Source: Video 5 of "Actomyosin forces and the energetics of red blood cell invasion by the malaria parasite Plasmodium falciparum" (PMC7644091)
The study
The authors make conditional mutants of Plasmodium falciparum myosin motors and a myosin light chain, and film merozoites (the blood-invading stage, about 1 µm) meeting human red blood cells, to test what the motors do in invasion.

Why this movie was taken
It is a single example of merozoite behaviour at a red blood cell. The parasite is the PfMyoB-cKO line treated with rapamycin, which removes the C-terminal part of the auxiliary motor myosin B. Purified late schizonts were held before egress with the inhibitor ML10, mixed with fresh red blood cells, washed free of drug and filmed in PBS at 37°C. One brightfield panel, 60x objective, no fluorescent marker shown; recorded at 3 frames per second. The printed clock is in seconds (0 to 166). Scale bar 2 µm. The authors added letters and an arrowhead to mark events.

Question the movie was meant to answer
How does the merozoite move when it meets the red blood cell, and what happens to both cells over time?

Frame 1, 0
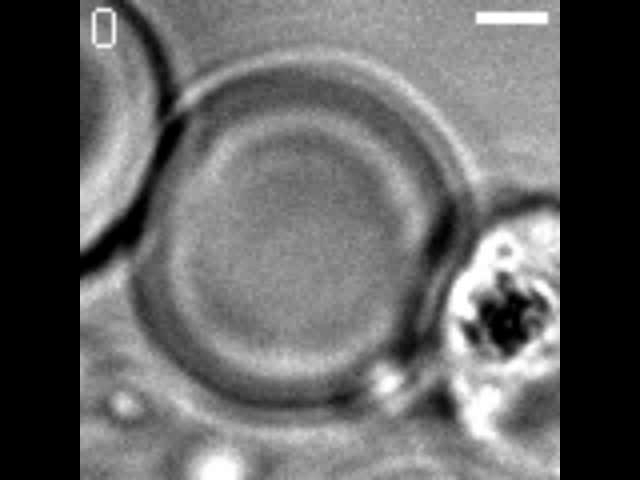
The system is a human red blood cell within reach of *Plasmodium falciparum* merozoites, the roughly 1 µm stage that must enter a new host cell soon after egress. From other work, a merozoite attaches, deforms the host membrane, reorients its apex against it, and secretes rhoptry and microneme proteins that build a tight junction. Actomyosin beneath the parasite's plasma membrane, driven mainly by myosin A, then pushes it through that junction into a vacuole, and the host often crenates (echinocytosis) and later recovers. Myosin B sits at the extreme apex; truncating it here tests whether this auxiliary motor helps the early steps.

At clock 0 the central red cell appears unperturbed: it keeps a smooth, round outline and the concentric rim and dimple of a biconcave disc, with no spicules or deep indentation. It touches another red cell on one side. On the other lies a late-stage parasite, identified by its dense central haemozoin, the crystallised waste of haemoglobin digestion; whether its membrane has already ruptured is unclear from one frame. A bright body of about merozoite size lies at the host's edge near this schizont, probably a free merozoite making contact, but only its later movement can confirm its identity and attachment.

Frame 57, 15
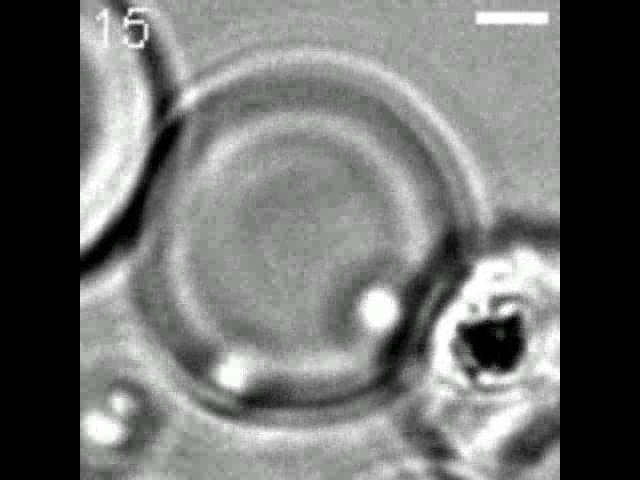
The merozoite is travelling over the host surface without yet committing to entry. The bright body suspected at clock 0 now behaves as expected for a merozoite: it leaves the host's margin, reaches the centre of the disc by about 5 s, moves on past it by 9 s, then turns back toward the rim next to the schizont. This looping path is roughly 11 µm in 15 s, about 0.75 µm/s on average, but uneven: it covers about 2 µm in the second after 10.7 s and barely advances between 6 and 8 s. Myosin A-driven gliding through surface adhesins is a good candidate, since *P. falciparum* merozoites are reported to glide at about 0.6 µm/s [PMC13212327]. The quick jump and the pause fit rolling or diffusion on a loose tether equally well, and a second merozoite-sized body drifts nearby and reaches the opposite part of the host's edge by 15 s.

The red cell keeps its rim and round outline, so strong deformation and tight junction formation are not evident. The dark halo moving with the merozoite may be optical rather than a dent. If this movement is gliding, truncated myosin B has not abolished it.

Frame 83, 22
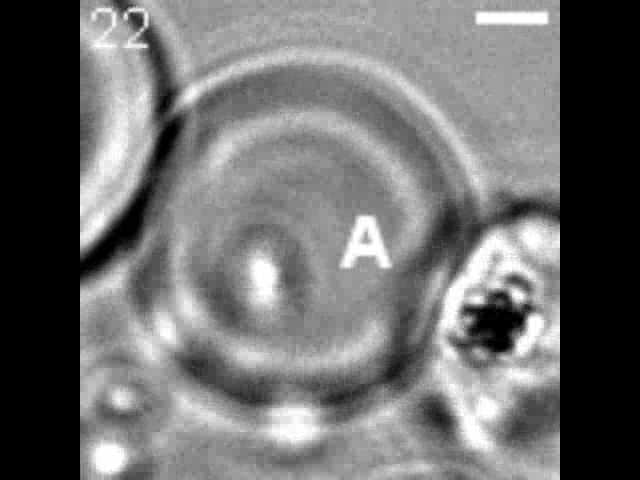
The merozoite next to the schizont keeps moving over the host, then slows and turns almost in place. It first runs along the rim, then crosses the disc to the opposite half, about 6 µm in the 6 s to clock 21, or somewhat faster than before. By 19 s it looks elongated instead of round, it is briefly round again at 20 s, and from 21 to 22 s it mainly rotates. It is probably tipping onto its side and pivoting on a surface tether, though a focus change could add to the shape difference. The authors' "A", their mark for attachment in companion films, appears at 16 s where this parasite passes. This path still suits gliding but does not exclude rolling.

The second merozoite shifts back and forth on the rim and lies outside it by 22 s, so its contact was probably weak and reversible, while another merozoite-sized body reaches the rim. The host keeps its disc shape, with no clear deep wrapping or entry. In the schizont, the haemozoin rearranges without net travel, consistent with crystals tumbling in a fluid digestive vacuole; it is not evidence of egress.

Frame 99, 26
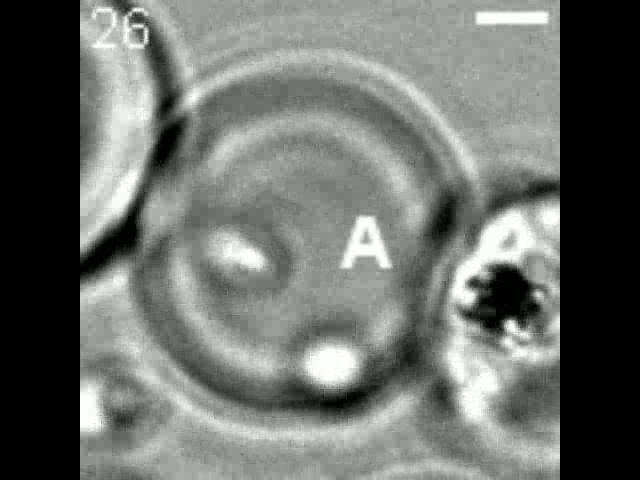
The leading merozoite has almost stopped travelling and is now pivoting over a small patch of host membrane. It compacts from elongated to round by about 22 s, stays within a few tenths of a micrometre from 23 to 25 s, then appears elongated again at 26 s along a different axis. A roughly egg-shaped cell would look like this if it stood nearly end-on and then tipped back, so the change supports the pivoting suggested earlier over focus alone. Adhesins probably hold it locally while it reorients, but Brownian tumbling on a tether would look similar, and the apex cannot be identified here.

The other merozoites remain loosely engaged. One slides about 3 µm along the rim between 24 and 26 s and fades where the two red cells meet; another moves onto the margin, back to its edge and on again. The host keeps its disc shape, so these contacts have not visibly progressed to strong deformation or entry.

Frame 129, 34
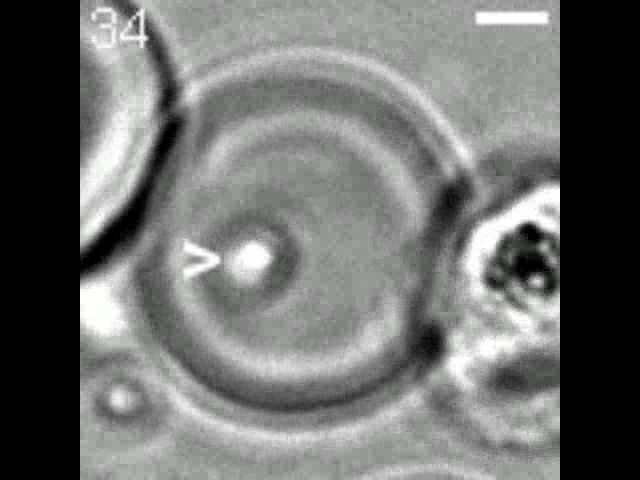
The leading merozoite stays anchored to one patch of host membrane and spins about it almost steadily in one direction before ending nearly end-on. Its centre moves less than about 1 µm in 8 s, but its long axis turns clockwise as displayed in nearly every step from 27 to 34 s, some 300° in all, about 40° per second; one large step near 30 s is too quick for its direction to be certain. The authors' arrowhead appears at 27 s as this turning begins. Brownian tumbling on a tether should swing both ways, so such a consistent sense makes active, motor-driven turning on the adhesive contact more likely, though unproven. It could help bring the apex, with its secretory organelles and myosin B, against the host. The cell looks compact and nearly round at 33 and 34 s, but it also looked round at 23–25 s and then tipped back, so junction formation is not established.

The merozoite on the lower margin is outside the host's edge by 27 s and gone by 30 s, showing reversible contact. Another appears beside the neighbouring red cell by about 30 s. The host keeps its disc shape, although its side facing the schizont is flattened. The schizont's haemozoin now shifts about 1 µm with nearby cell structures, so the schizont itself is moving or rearranging; egress is not clear.

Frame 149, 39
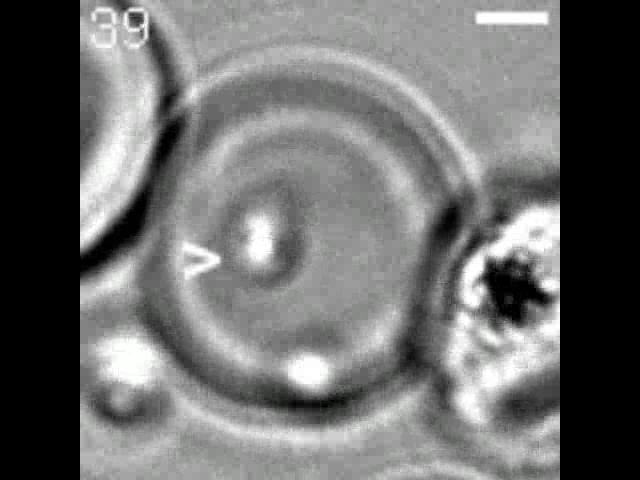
The leading merozoite does not hold its end-on pose. It stays compact until about 36 s, then tips over and by 37 s lies elongated again, its long axis turning about 40° by 39 s, in the same clockwise sense as before. Its centre shifts only about 0.7 µm, so adhesins probably still hold it to one patch of membrane. The return to a tilted pose weakens the idea that it had reached stable apical alignment at 34 s. The repeated sense of turning favours continued, probably active reorientation over random tethered tumbling.

A second merozoite appears at the lower margin by 35 s, drifts off at 36 s, returns at 37 s and moves onto the host between 38 and 39 s. That last step, about 2.5 µm in roughly a second, outpaces the leader's earlier travel and could be diffusion or flow as easily as motor-driven gliding.

The host keeps its disc and flattened side, with no deep wrapping, entry or spicules. The schizont's haemozoin keeps tumbling and shifts further, without clear egress.

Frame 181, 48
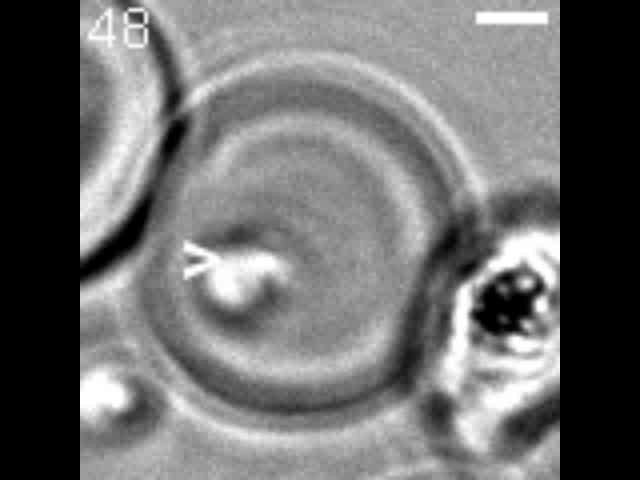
The leading merozoite turns more slowly while it stays tilted on the host, until another merozoite runs into it. From 40 to 45 s its position changes by only about half a micrometre and its long axis rocks by some 20° either way, ending about 20° further clockwise. This slower turning suggests a firmer grip, perhaps broader adhesin contact along its side. It is not end-on, and junction formation remains unsupported.

The second merozoite follows the lower margin, covering about 4 µm in roughly 5 s, close to the leader's early pace and compatible with gliding. What is probably the same cell then moves about 3.5 µm inward in 2 s and overlaps the leader between 47 and 48 s. The leader has already shortened and turned by 46 s, when the newcomer is still more than a body length away, so this turn need not be a knock. Once they overlap, neither cell's pose can be read.

The host's edge is briefly disturbed where merozoites touch or cross it, then looks smooth again, as expected of an elastic membrane skeleton. No deep wrapping, entry or spicules appear, and egress from the schizont is still not evident.

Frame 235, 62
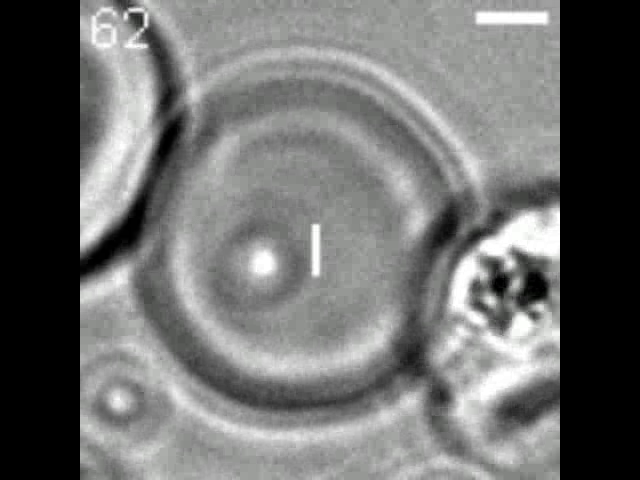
The merozoite appears to have achieved a sustained apical alignment and is starting to enter. After the collision, the two parasites separate by 50 s. The newcomer moves off along the host's margin to the neighbouring red cell and is lost by about 57 s, so its contact was reversible, while the leader keeps its grip. The leader turns clockwise again, about 100° between 50 and 53 s, looks round for a moment at 55 s and is tilted once more at 56–57 s. From 58 s it becomes steadily rounder and smaller and holds its place within about 0.3 µm to 62 s. The arrowhead disappears at about 56 s, so it spans the turning on the spot.

The authors' "I", their mark for internalisation, appears at 62 s, about 45 s after "A". In intact strains this pre-invasion phase averages 9–13 s [PMC4344246], and another film of this mutant also takes about a minute, so the wait is long, though one cell cannot show why. A tight junction resisting tilt, with myosin A beginning to drive the cell inward, would fit the stillness and shrinking profile, so truncated myosin B has probably not prevented alignment.

The host shows no deep wrapping or spicules, and the authors mark no deformation here. The schizont's haemozoin keeps rearranging without clear egress.

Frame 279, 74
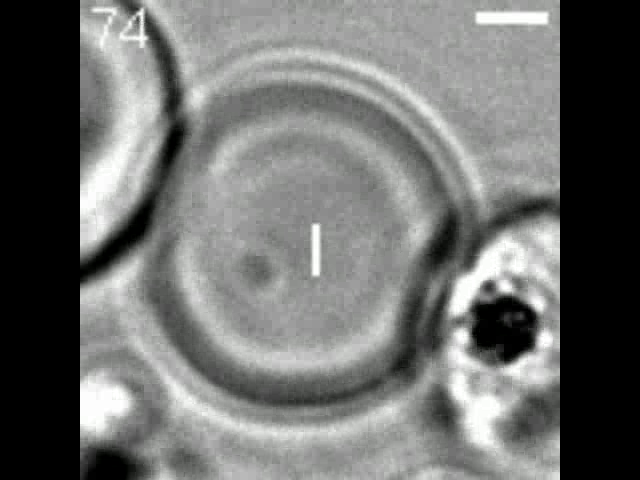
The merozoite is now entering the red cell, which strengthens the reading of "I" as the start of invasion. Its bright profile shrinks steadily from 62 to 68 s, then gives way by 70 s to a faint dark spot that stays within a few tenths of a micrometre of the attachment site through 74 s. Myosin A is probably driving the parasite down through the tight junction, nearly along our line of sight, while host membrane closes around it as a vacuole. Depth and the haemoglobin-rich surroundings would both alter its contrast. A merozoite of the same mutant fades in place in the same way in a companion film. Drifting away is unlikely because the spot holds position, but closure of the vacuole cannot be seen. Most of the change takes about 8 s, close to the 10–11 s average reported for entry by intact parasites [PMC4344246], so truncated myosin B does not prevent entry in this cell.

The host keeps its disc, without spicules. Its flattened side dents further by 72 s as the schizont shifts and its haemozoin regroups, probably from that neighbour's pressure rather than invasion; egress is still unclear.

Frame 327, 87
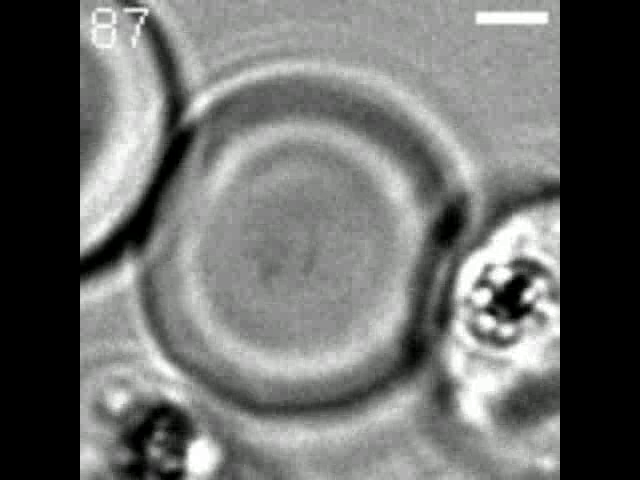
The merozoite has probably finished entering and now lies inside the red cell. Its dark spot weakens to a faint ring by 76–78 s, then to a barely visible smudge within about 0.5 µm of the entry site by 87 s. A parasite sealed in its vacuole would lose contrast against haemoglobin, though a focus change could add to this, and membrane sealing cannot be seen. The authors' "I" is gone by 78 s, so they score entry as about 15 s. That is somewhat longer than the 10–11 s average for intact strains [PMC4344246], but one cell cannot tell whether truncated myosin B slows this step.

The host has not begun to crenate. Its dented flank instead springs back toward a straighter edge as the schizont shifts, which supports pressure from that neighbour as the cause and shows that the membrane skeleton remains elastic.

The schizont's haemozoin keeps rearranging, with small bright bodies around it that cannot be identified as merozoites. A second haemozoin-bearing body drifts in near the lower margin, perhaps residue from an earlier egress.

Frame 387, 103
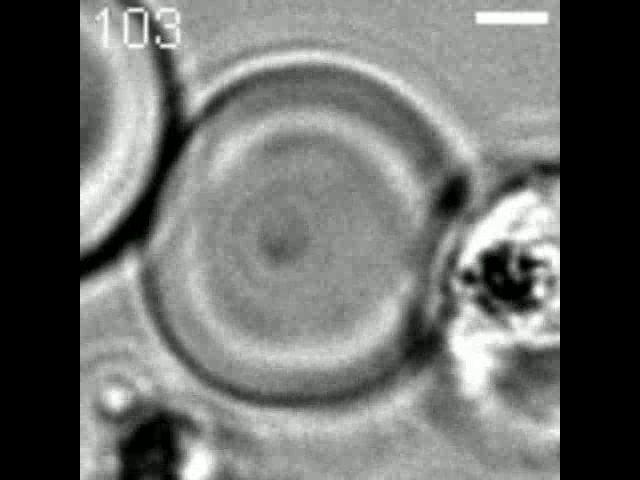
The parasite appears to be settled inside the red cell, and the host is in the quiet period between entry and any crenation. Its faint smudge persists near the entry site, becomes a compact dark spot with arcs around it by 97–100 s, then broadens into a dark patch by 103 s, having drifted about half a micrometre toward the middle of the disc. This continued presence supports an internalised parasite over a merozoite that drifted away. The contrast could change as the parasite rounds or turns within its vacuole, but the host's rim changes too, so a small focus shift could explain much of it. Vacuole sealing remains unseen.

The host keeps a smooth outline without spicules about 25 s after the "I" disappeared; in other work, crenation starts on average 31–38 s after entry ends [PMC4344246]. By 103 s its inner rim is interrupted beside the schizont, more likely from renewed pressure there or slight tilting than from early crenation. The schizont's haemozoin keeps tumbling, without clear egress.

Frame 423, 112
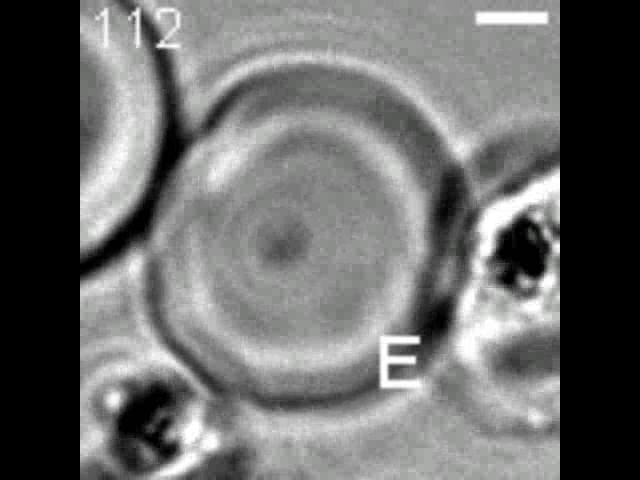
The red cell is beginning to crenate, its delayed response to invasion. The authors' "E", their mark for echinocytosis, appears by 109 s, about 31 s after "I" disappeared, as usual for intact parasites, which average 31–38 s [PMC4344246]. The change starts subtly: a streak grows along the inner rim near the neighbouring red cell from about 108 s, and by 112 s the outline there is notched while the lower margin has straightened into a blunt corner. No true spicules have formed. Rhoptry lipids and proteins added to the membrane could upset the balance between its leaflets and skeleton. Calcium entry is a weaker candidate, since chelating it inside the red cell did not prevent crenation elsewhere [PMC4344246]; nothing here measures either. The haemozoin-bearing residue now lies beside the straightened margin, so contact may contribute there; it cannot readily explain the opposite notch.

The rim beside the schizont becomes continuous again, supporting transient pressure or tilt at 103 s. The dark spot stays within the disc, less than 1 µm from the entry site, consistent with a retained intracellular parasite. The schizont shifts nearly 1 µm between 111 and 112 s, without clear egress.

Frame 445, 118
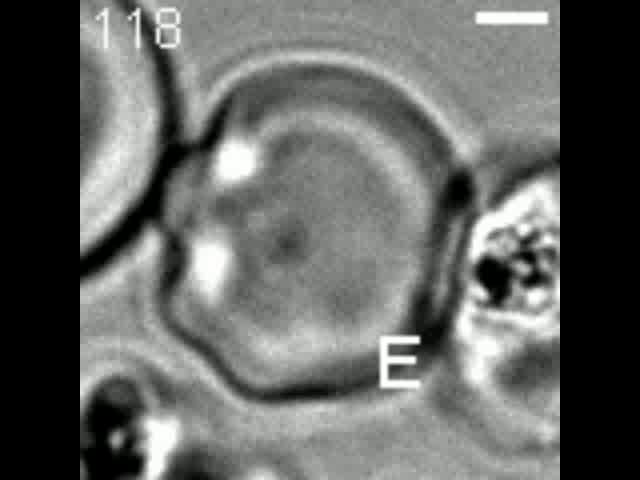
The red cell is now clearly crenating, and the change accelerates. The streak near the neighbouring red cell condenses into a compact bright spot by 113 s. A second spot forms farther along the inner rim from about 116 s and is intense by 118 s. Both grow in place rather than arriving from outside, so they are probably membrane bulges or folds focusing light, not merozoites. Between 116 and 118 s the outline notches on both sides of a small lobe touching the neighbour, while the far rim stays rounded.

The lower margin turns angular and then concave even as the haemozoin-bearing residue drifts away, so my earlier suggestion that contact contributed there now looks weak. Crenation starting on one side suggests uneven stress, perhaps from local membrane or skeletal change or adhesion to the neighbour. The off-centre entry site lies toward this same side, so rhoptry material spreading from it could act here first, but that is a guess.

The parasite's spot remains visible, now about 1 µm from the entry site toward the disc's centre. The schizont's haemozoin spreads into several clumps by 118 s, without clear egress.

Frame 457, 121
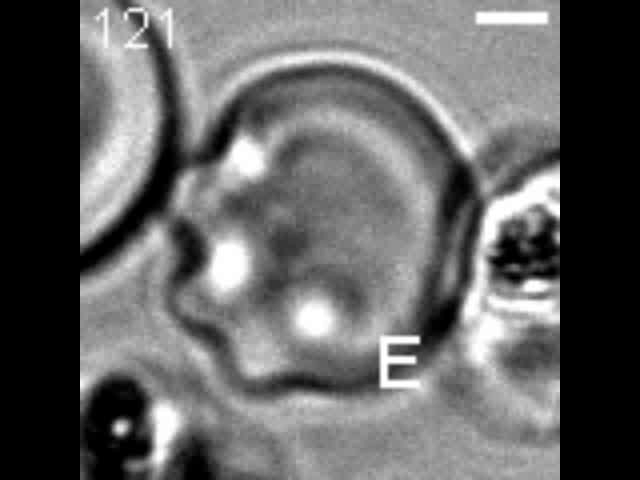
Crenation is spreading around the red cell, with the membrane apparently buckling in quick local steps. A third bright spot brightens in place on the lower inner rim in under a second around 119 s, then persists; like the first two, it is probably a bulge or fold focusing light. Neighbouring spots lie roughly 3 µm apart. In echinocytes, spicule size and spacing reflect a balance between membrane bending and stretch of the spectrin skeleton, so a slowly building stress could make each patch snap abruptly.

The lower margin changes from angular to scalloped by 120–121 s. The notch below the neighbour deepens and that flank draws inward about 0.5 µm, narrowing the lobe still touching the other red cell, while the far rim stays smooth. Water loss or membrane redistribution could explain this; volume cannot be read from one plane.

The parasite's dark spot stays near the entry site but blurs as the surface folds. The schizont's haemozoin tumbles and shifts slightly away, without clear egress.

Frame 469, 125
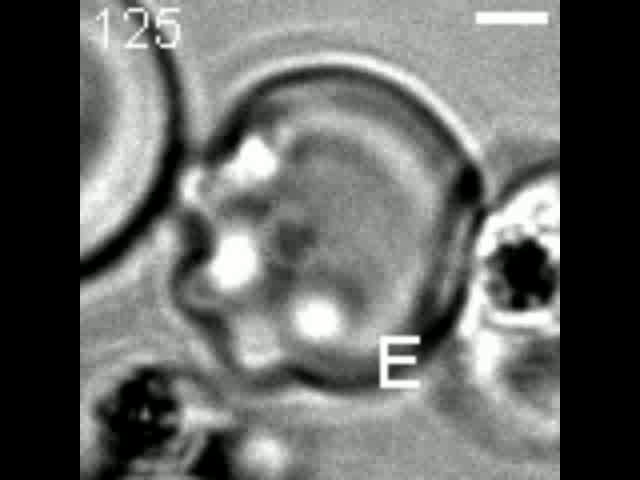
Crenation is now deepening in the folds that already exist rather than adding new ones, as if the early quick buckling has given way to slower growth. The three bright bulges stay in place and none appears as abruptly as the third did at 119 s, although the upper one becomes irregular by 125 s and a paler patch in the lower corner brightens gradually. The scallops between them sharpen: the flank's lower notch is more pronounced by 124–125 s, the underside has a distinct indentation, and the lobe still touching the neighbouring red cell ends in a small bright tip. That tip suggests adhesion holds the membrane there while the cell around it contracts or folds, but this is a guess.

The far rim remains smooth, so the shape change is still one-sided. The parasite's dark spot moves only with the slight shift of the whole cell, consistent with staying inside.

The haemozoin-bearing residue turns and drifts back toward the margin, after scalloping was already established. The schizont's crystals regroup into a compact clump, without clear egress.

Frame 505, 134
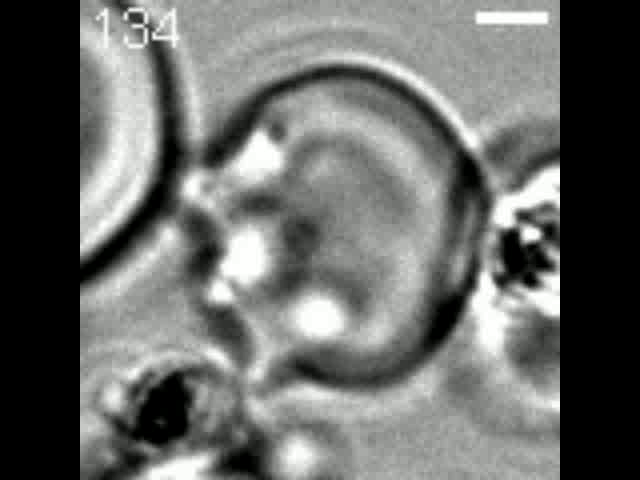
Crenation moves from broad scallops to narrower points as the red cell's buckled side keeps drawing in. The paler patch in the lower corner shrinks by 126–128 s to a small bright tip. The rounded bulge farther up the flank flattens gradually, and its edge retreats about 0.5 µm. At 133 s the neighbouring bright fold grows an extension, which is a separate small spot by 134 s. This suggests that one broad bulge has sharpened into a small spicule, as expected if membrane outgrows the volume it encloses or its outer leaflet expands, though neither is measured.

The tip against the neighbouring red cell stays put, consistent with local adhesion. The lower tip now abuts the haemozoin-bearing body, so contact may shape it too. That body shows a curved outline, so it may still be membrane-bound rather than bare residue.

The far rim stays smooth and the parasite's dark spot persists. The "E" disappears by 134 s although crenation has not reversed, so it probably marks onset. The schizont's haemozoin loosens and shifts without clear egress.

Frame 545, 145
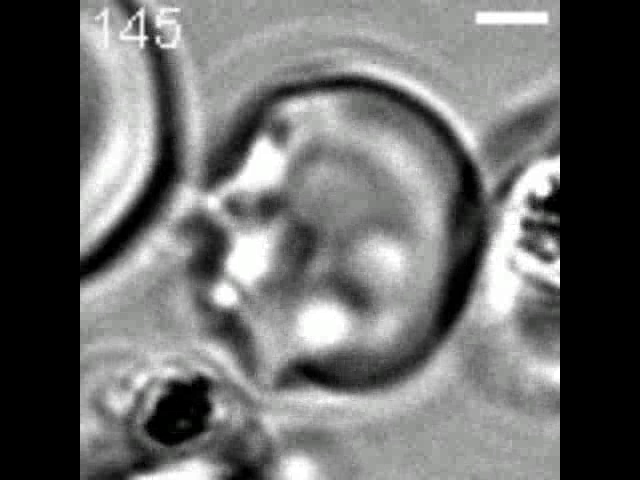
Crenation now extends beyond the originally buckled side, again by an abrupt local step. A fourth bright spot appears on the host half nearer the schizont by 136 s, where nothing was evident at 134 s. It then moves about 0.4 µm toward the centre and broadens by 140 s, with a dark spot deepening beside it, and persists to 145 s. It is probably a bulge or fold on one face of the cell, nearly 3 µm from the lower bulge and so near the earlier spacing. A merozoite landing from above could look similar, but its broadening and stable final position favour membrane buckling.

The older bulges persist. The tip against the neighbouring red cell narrows and is drawn inward slightly, while the upper margin flattens into a faint corner. The flank facing the schizont becomes rounder as that cell shifts, consistent with relieved pressure.

The dark spot taken for the parasite keeps roughly its place, though folds now cast similar ones. The lower haemozoin body's rounded outline strengthens the idea that it is membrane-bound; egress from the schizont is not evident.

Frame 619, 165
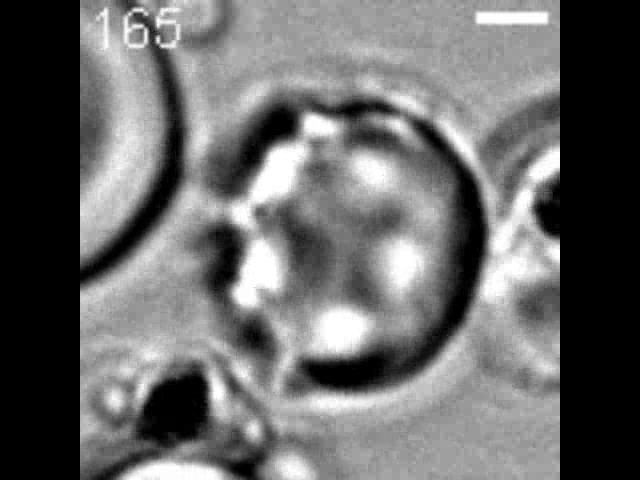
Crenation has spread over most of the red cell, which now resembles an early echinocyte more than a disc. The upper margin notches by 151 s, and a bright fold sharpens beneath it by 155 s. Another bulge emerges on the upper face by 158 s and strengthens in place to 165 s, replacing the last of the dimple's inner rim. It fills a gap in a rough ring of large bulges about 2.5–3 µm apart, supporting buckling set by membrane bending and spectrin elasticity. The far upper rim, smooth until now, starts to fold by 165 s.

The upper and neighbour-facing flanks draw in by roughly half a micrometre, perhaps through water loss. The tip also retreats from the neighbouring cell, so any adhesion there yields. The small spot I called a new spicule merges back with its bulge and was probably a transient fold.

The parasite can no longer be separated confidently from the folds' dark patches. Near the movie's end there is no recovery or clear schizont egress; truncated myosin B has not prevented the apparent sequence from contact to entry to crenation in this cell.

